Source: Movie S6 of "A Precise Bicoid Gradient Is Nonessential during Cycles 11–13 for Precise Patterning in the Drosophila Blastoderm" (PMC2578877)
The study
The authors hold the two halves of living Drosophila embryos at different temperatures, using two laminar streams in a microfluidic device, and study nuclear divisions, the maternal morphogen Bicoid (Bcd) and later patterning.

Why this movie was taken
It is the temperature-step case, to be compared with an embryo at uniform 23°C. One dechorionated embryo expressing a Bcd-eGFP fusion protein (green, brighter where there is more Bcd) is shown, anterior left at 20°C, posterior right at 27°C. In normal embryos at this stage Bcd is in nuclei during interphase and leaves them during mitosis. The embryo was staged at about cycle 8, put in the step at cycles 9-10, and imaged during nuclear cycles 11-13 with a multi-point confocal (×20 objective), about every 45 s. Stacks ran from surface to mid-plane; whether the movie shows one plane or a projection is not stated. Single panel; no printed clock or scale bar.

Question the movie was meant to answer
How is Bcd-eGFP distributed along the embryo over time when its two halves are at different temperatures?

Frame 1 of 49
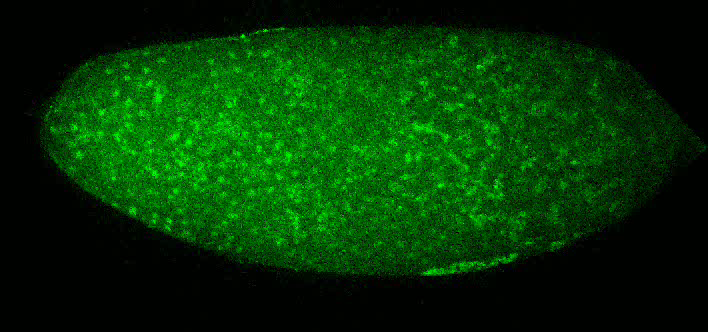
The fly embryo here is a syncytium: nuclei divide in near synchrony in one shared cytoplasm, with no membranes between them. From other work, maternal *bicoid* mRNA is held at the anterior pole, and the Bcd protein made there spreads and is degraded, giving a gradient that falls toward the posterior. Nuclei import Bcd in interphase and release it when their envelopes become permeable in mitosis, so Bcd-eGFP reports both the gradient and the phase of the nuclear cycle. Warmth speeds the cycle and probably also Bcd synthesis, movement and breakdown. With the anterior at 20°C and the posterior at 27°C, the experiment asks whether the gradient is distorted and whether the halves fall out of step.

In the cool half, many nuclei already seem to hold Bcd, as small, separate spots brighter than the cytoplasm around them, which suggests interphase, probably around cycle 11. The cytoplasmic signal is also higher there and fades toward the posterior tip, though the curving surface leaving focus could add to that. The warm half has irregular patches and streaks rather than a clear nuclear array. These may be yolk autofluorescence or nuclei in another phase; one frame cannot tell, nor show any effect of temperature.

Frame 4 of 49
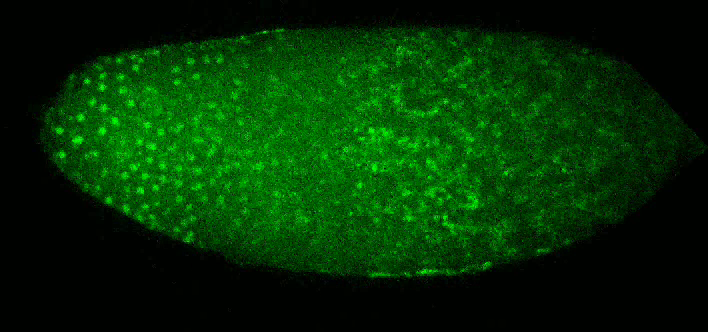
Nuclei at the anterior end are now concentrating Bcd. Over roughly two minutes, spots that were faint and uneven became a sharp, regular array across about the first third of the embryo, in the cool half. Import through intact envelopes would do this, so these nuclei are in interphase, perhaps filling after a mitosis, although no division was seen. They are brightest near the pole, where Bcd is most abundant.

Behind them, toward mid-embryo, many earlier spots have disappeared and Bcd looks diffuse. Those nuclei may be entering mitosis and releasing Bcd, or may not have filled yet; less Bcd or a change of focus could also contribute. Some of the spots I took for nuclei in the first frame may instead have been yolk.

In the warm half, the irregular patches change shape and drift anteriorly, as does the bright strip along one edge. The cool half's nuclei ride the same way, so one flow is carrying cortex and deeper cytoplasm together. It is the patches' irregular, changing shape, rather than their movement, that suggests yolk-rich cytoplasm. Without a nuclear array there, the halves' cycles cannot yet be compared.

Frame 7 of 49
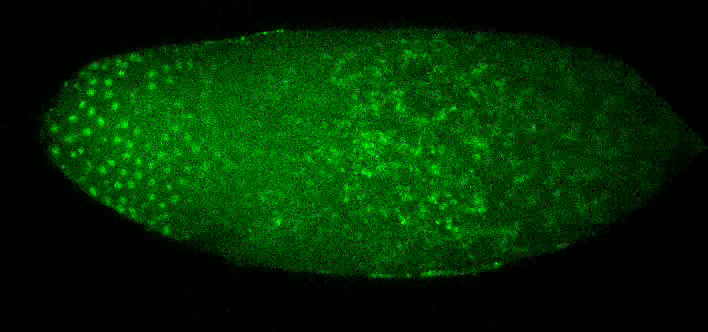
Nuclei in the cool half are giving up their Bcd in sequence, from mid-embryo toward the anterior pole. Over about two minutes, those at the rear of the array faded one after another while those near the pole stayed bright, leaving smooth, diffuse Bcd behind them. This favours release at mitotic entry over the alternative I gave earlier, that these nuclei had not yet filled. The warmer side probably reaches mitosis first, with the transition spreading through the shared cytoplasm into the cool half. No daughter nuclei are visible, though, and loss of focus could add to the fading.

The array also rides anteriorly, by about one nuclear spacing near the pole and two or more at its rear, while the embryo's outline stays still, so cortical cytoplasm is carrying the nuclei. Nuclei that can be followed fade as they travel, so transport alone does not move the front. The warm half's patches do not share this shift: they stop and begin to turn posteriorly, as deeper cytoplasm would if it returned beneath a cortex moving the other way. They still form no countable array, so that half's phase remains unknown.

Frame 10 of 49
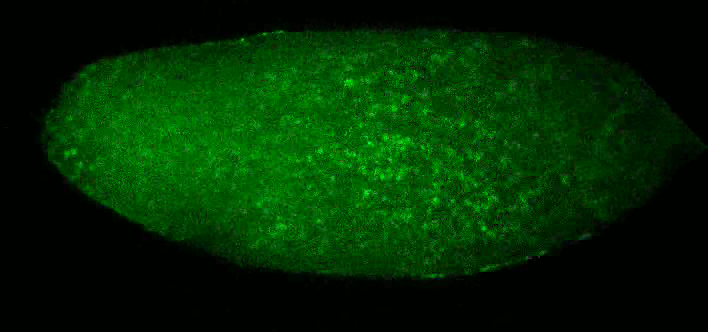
Mitotic release of Bcd has now swept to the anterior pole. In a little over two minutes the front array emptied from its rear edge forward, leaving only a few nuclei at the tip still holding Bcd. The steady direction strengthens the case for a mitotic wave over loss of focus. The order could come from Cdk1 activation spreading through the shared cytoplasm, or from nuclei nearer the warm side simply running ahead; this movie cannot separate them.

With nuclei open, free Bcd lies nearly level across the cool anterior half and falls beyond mid-embryo, so the anterior-high distribution outlasts its nuclear stores even though little slope shows within the cool half.

The warm half's patches and the bright strip along one edge now drift posteriorly, reversing their earlier movement. In earlier fly cycles, cortical contractions drive bulk cytoplasmic flow, but such flows become small from about cycle 7 (PMC10645513). A flow this large at cycles 11 to 13 is therefore unusual, and the temperature step may enhance it. These patches are still most likely yolk-rich cytoplasm, so the warm half's phase remains unread.

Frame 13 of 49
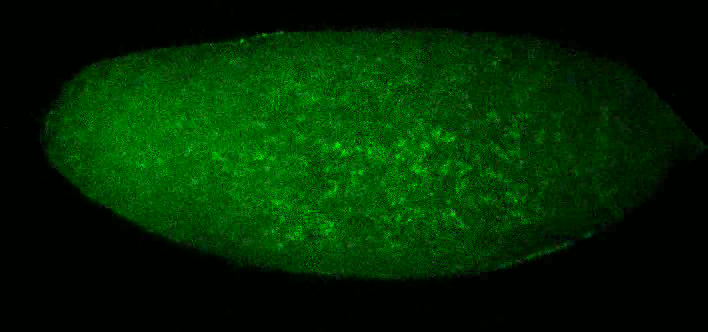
The last nuclei at the anterior pole have now let go of their Bcd. The few still bright at the tip dimmed within about a minute and a half and none have replaced them, so the whole visible cool half is probably in mitosis with permeable envelopes. Mid-embryo nuclei, which emptied first, have not visibly refilled some six minutes later. Cool cytoplasm probably prolongs mitosis, but weak import in small new nuclei could also hide refilling, and no daughters are visible.

Freed Bcd still forms a smooth haze that is nearly level from the pole to mid-embryo and falls across the warm half, so cytoplasmic mixing over these minutes has not evened out the two halves.

The bright mid-embryo patches keep drifting posteriorly, by several nuclear diameters in all, and the strip along the edge moves the same way. They deform and some fade as they go, as yolk-rich cytoplasm moving in and out of the imaged depth would. The flow therefore continues after the last nuclei empty, while the warm half's phase remains unread.

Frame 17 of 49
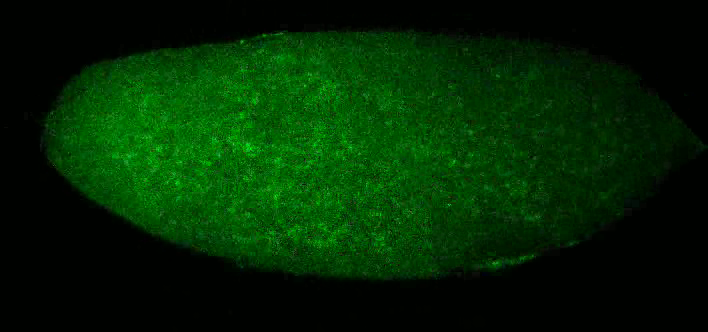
Yolk-rich cytoplasm in the cool half is still streaming posteriorly, at times by about one nuclear spacing per frame, and only at the end of these three minutes does the flow start to reverse. The reversal begins in the warm half: patches there and the bright strip along the edge turn anteriorly while those nearer the pole still move back. The patches also become visible progressively nearer the anterior pole, but as each moves posteriorly this is probably yolk rising into the imaged depth rather than being carried forward. Patches keep deforming and fading as they travel, so individual ones cannot be followed throughout.

The first anterior drift of the movie accompanied nuclear filling, so this turn may mark the approach of mitotic exit. In other fly embryos, cortical contraction can drive bulk flow (PMC10645513), and a warm half further on in its cycle would turn first. That link is a guess.

Nuclei have not visibly recovered Bcd. The anterior haze is grainier, which could be the first weak import into daughters, but the grains are irregular and arrive with the patches, so yolk is at least as likely. Free Bcd stays higher in the cool half. The smoother, dimmer warm half probably reflects departed patches more than Bcd loss, and its nuclear phase is still unread.

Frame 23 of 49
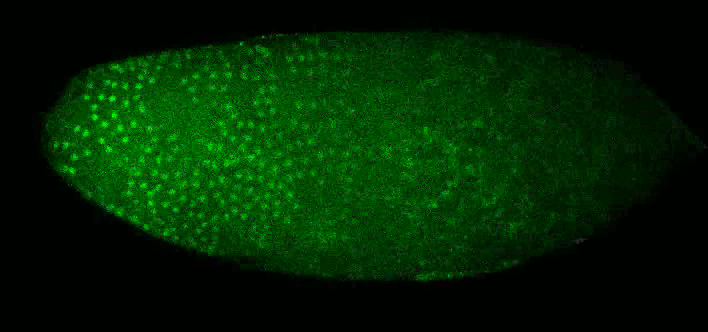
Nuclei in the cool half have left mitosis and are importing Bcd again, probably at the start of cycle 12. Spots emerge first near mid-embryo, on the side of the cool half facing the warm boundary. Over the next two to three minutes the array sharpens all the way to the anterior pole, where nuclei become brightest. Re-entry into interphase thus follows the same order as Bcd release, as expected if nuclei nearer the warm half lead. Bcd abundance alone would have made the pole fill visibly first, and in the companion embryo held at uniform 23°C the pole does fill first. The gap within the array is probably out of focus rather than empty of nuclei.

The anterior turn of the flow spreads from the warm half into the cool half as filling begins. The refilled nuclei then ride anteriorly by several spacings, together with the strip along the edge, which slows by the end. This supports linking the flow to mitotic exit.

The rearmost nuclei dim again in the last minute, possibly the first sign of another release, though drift out of focus could also do this. The warm half shows blotches but still no clear array.

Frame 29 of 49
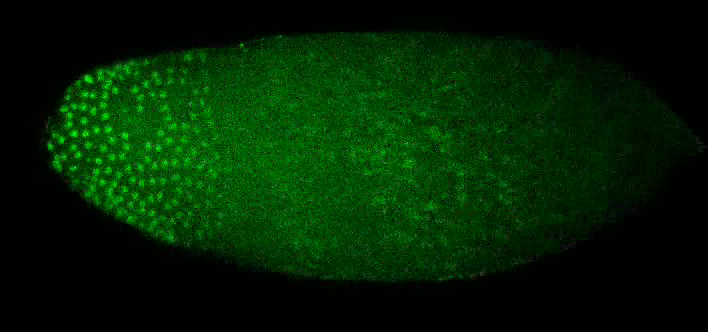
Nuclei nearest the pole are holding a full load of Bcd while those behind them lose it, so two cycle phases now coexist in the shared cytoplasm. The polar nuclei brighten for the first two minutes or so and then hold steady, without visibly swelling, as import nearing a plateau would produce. The rear of the array fades to diffuse signal over about four and a half minutes. The limit of bright nuclei retreats from roughly 40% to a little over a quarter of the embryo's length, ending in a fairly straight front across the axis.

Nuclei also ride anteriorly, by about two spacings near the pole and five or six at the rear, so much of the retreat is transport. Individually followed nuclei still fade in order as they travel, the rearmost first, while the cytoplasm around them keeps its brightness, which favours release over focus loss. Repetition of the earlier order suggests a second mitotic release, probably ending cycle 12 locally, although no daughters are visible.

Mid-embryo patches meanwhile drift slightly posteriorly, against the nuclei, and form no regular array, leaving the warm half's phase unread. Bcd remains highest anteriorly.

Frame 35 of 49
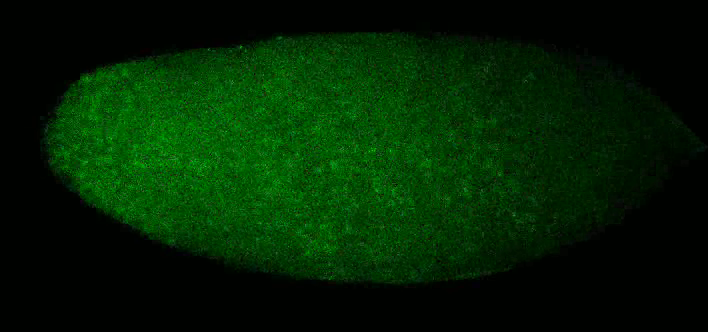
The second release of Bcd has now reached the anterior pole, so the visible nuclei of the cool half are probably all in mitosis, ending cycle 12. For about the first two minutes only the rear of the array kept fading while nuclei near the pole stayed bright. Over roughly the next two, the polar nuclei emptied as well, those along one flank slightly later, and none remain distinct. This repeats the rear-to-pole order of the first release, with little bulk movement of the array, so it weakens loss of focus as the explanation for the earlier fading.

The two releases finished at the pole roughly 18 minutes apart. That is longer than cycle 12 typically lasts at 25°C in other work, as expected if cool cytoplasm slows the cycle.

Freed Bcd probably explains the slightly brighter anterior haze, which still falls posteriorly. Mid-embryo patches blur into it, and the warm half's phase remains unread.

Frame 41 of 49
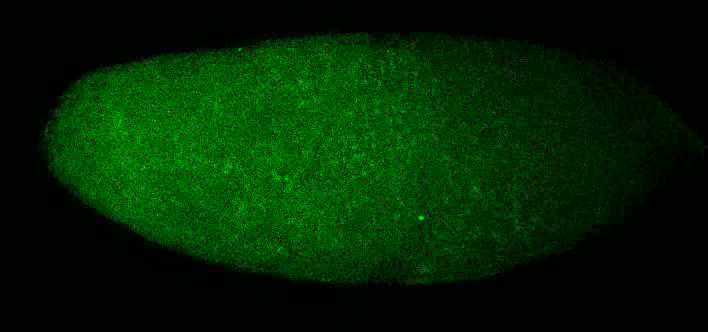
The cool half's nuclei probably remain in mitosis 12 or have only just left it: some four and a half minutes after the polar nuclei emptied, Bcd there is still diffuse and no array has returned. Near mid-embryo, along one flank, fine, closely spaced dots appear in the last minute or so. They may be the first cycle-13 daughters importing Bcd, in the same order as before, but they barely exceed the noise.

Irregular patches, probably yolk-rich cytoplasm, again come into view nearer the pole, reshaping as they do. Those that can be followed stay put or creep posteriorly, as in the previous mitosis but more weakly, so no anterior flow has yet announced mitotic exit.

Free Bcd is nearly level from the pole to mid-embryo and falls beyond. A straight, sharper drop, which formed over the last few minutes, now crosses mid-embryo, but its abruptness beside a fixed bright speck suggests the stream interface or an optical effect rather than a new Bcd boundary. The dim warm half still shows no readable nuclear phase.

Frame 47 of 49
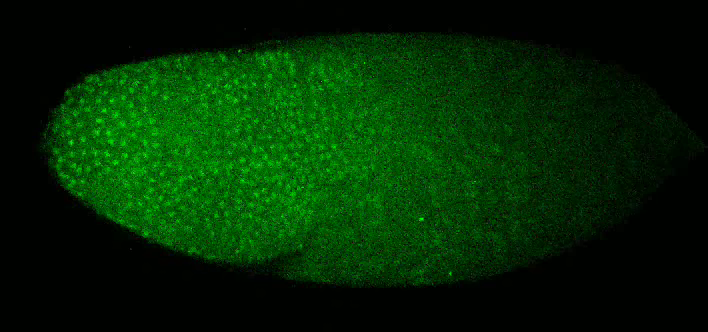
Nuclei of the cool half have left mitosis and are importing Bcd again, probably at the start of cycle 13. The faint mid-embryo dots noted before become a clear band of small, closely packed nuclei, supporting the idea that they were daughters. Filling reaches the pole about two minutes after this band becomes distinct, and polar nuclei end up among the brightest, where Bcd is most abundant. Entry into interphase has now run from the warm side to the pole twice, opposite to the pole-first order of the companion embryo at uniform 23°C, so local cycle timing, rather than Bcd amount, probably sets the order.

The array's rear is carried anteriorly by three or four spacings, the anterior flow returning as nuclei refill. Dark indentations on both flanks, which began near the mid-embryo drop, move the same way and leave the fixed speck behind, so they are probably a travelling fold or depression of the cortex. The faint drop itself stays near the speck and weakens, so the fold does not fully explain it and my stream-interface reading still stands.

Rear nuclei lose contrast at the end, too soon for another release, so they probably leave focus. The warm half still shows no array.

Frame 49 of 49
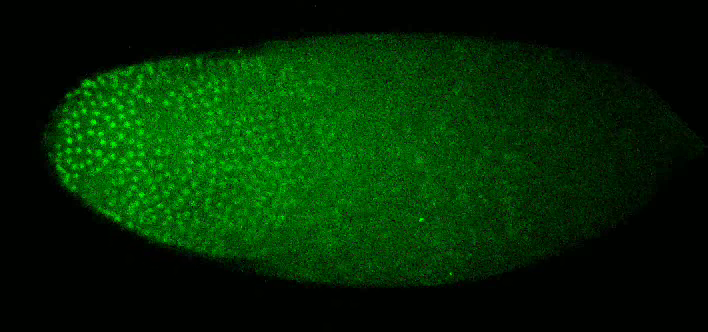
Nuclei in the cool half are still loading Bcd in early interphase, probably of cycle 13. Over the last minute and a half, those nearest the pole become brighter without growing visibly larger, while the cytoplasm between them stays about as bright as before. Import therefore does not visibly drain the surrounding pool, and continued anterior synthesis or anterior flow may be replenishing it, though a change of focus could contribute. Their stronger signal than mid-embryo nuclei, although they filled later, fits the higher anterior Bcd supply.

The cortex carries the rear of the array anteriorly by about three more spacings, and the indentation on one flank moves with it and becomes shallower, supporting a transient cortical deformation. Rear nuclei fade as they travel, still most likely through focus loss.

Across two rounds of release and refilling, Bcd stays higher in the cool half, and the mid-embryo drop is no longer obvious. The warm half never shows a readable array, so its lead remains inferred, and subtler distortion of the gradient needs measurement against the uniform-temperature embryo.

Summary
In the early fly embryo, nuclei share one cytoplasm. Bcd made at the anterior pole spreads posteriorly; nuclei import it in interphase and release it in mitosis. Times assume 45 s per frame. Cool-half nuclei concentrated Bcd by about 2 min, then released it from mid-embryo toward the pole, the last emptying by 9 min. They refilled by 16.5 min, probably in cycle 12, mid-embryo again leading. A second release followed the same order: at 21 min polar nuclei were still full while those behind were emptying, and by 25.5 min none remained distinct. Smaller, more closely packed nuclei refilled by 34.5 min, probably in cycle 13, and were still loading at 36 min. No division was seen directly, so cycle numbers are inferred. Nuclei rode anteriorly while filled, and yolk-rich cytoplasm streamed posteriorly around and during the first mitosis. Bcd stayed higher in the cool half throughout. Warm-half nuclei never became readable.

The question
This movie answers it partly. Bcd-eGFP is higher in the cool anterior than the warm posterior at every stage, whether held in nuclei (frames 23 and 49) or freed (frames 10 and 35). During mitosis, free Bcd is nearly level across the cool half and falls beyond mid-embryo (frames 10, 13 and 41); in the companion embryo at uniform 23°C it falls more evenly. With one embryo each, and yolk and curvature affecting the signal, this is only a hint of distortion. A faint straight drop near mid-embryo from about frame 35 may be the stream interface; a cortical fold moved away from it. The clearest difference is timing: cool-half nuclei exchange Bcd from mid-embryo to pole (frames 4–13, 17–35, 41–49), whereas in the uniform embryo the pole leads. Changes in gradient length or amplitude remain unresolved.

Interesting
1. Release and refilling both run toward the pole, twice, against the anterior-first wave usual at 25°C (PMC13197460). A companion histone-marked embryo in the same step also shows a wave from warm to cool. The second release lags at the pole by about 5 min but refilling by only about 2, so a fixed delay is not enough. A Cdk1 wave or each nucleus following its local temperature could set the order. A Cdk1 sensor with histone-RFP, reversed steps and reduced Chk1 could separate them.

2. Yolk streams posteriorly into and through the first mitosis and turns anteriorly, from the warm side first, as nuclei refill; afterwards nuclei ride anteriorly while deeper patches creep back. The uniform embryo scarcely flows, so the step probably causes or enlarges this. Cortical contraction is a likely motor but a guess. Imaging myosin and yolk, with and without Rho-kinase inhibition, at uniform and stepped temperatures would test it.

3. Free Bcd stays higher in the cool half for minutes despite this flow, and polar nuclei end among the brightest though filled last. Slow mixing, continued anterior synthesis or anterior cortical flow could maintain it. Persistence is clear, its mechanism a guess. Photoconvertible Bcd, followed through mitosis, would separate old protein from new.

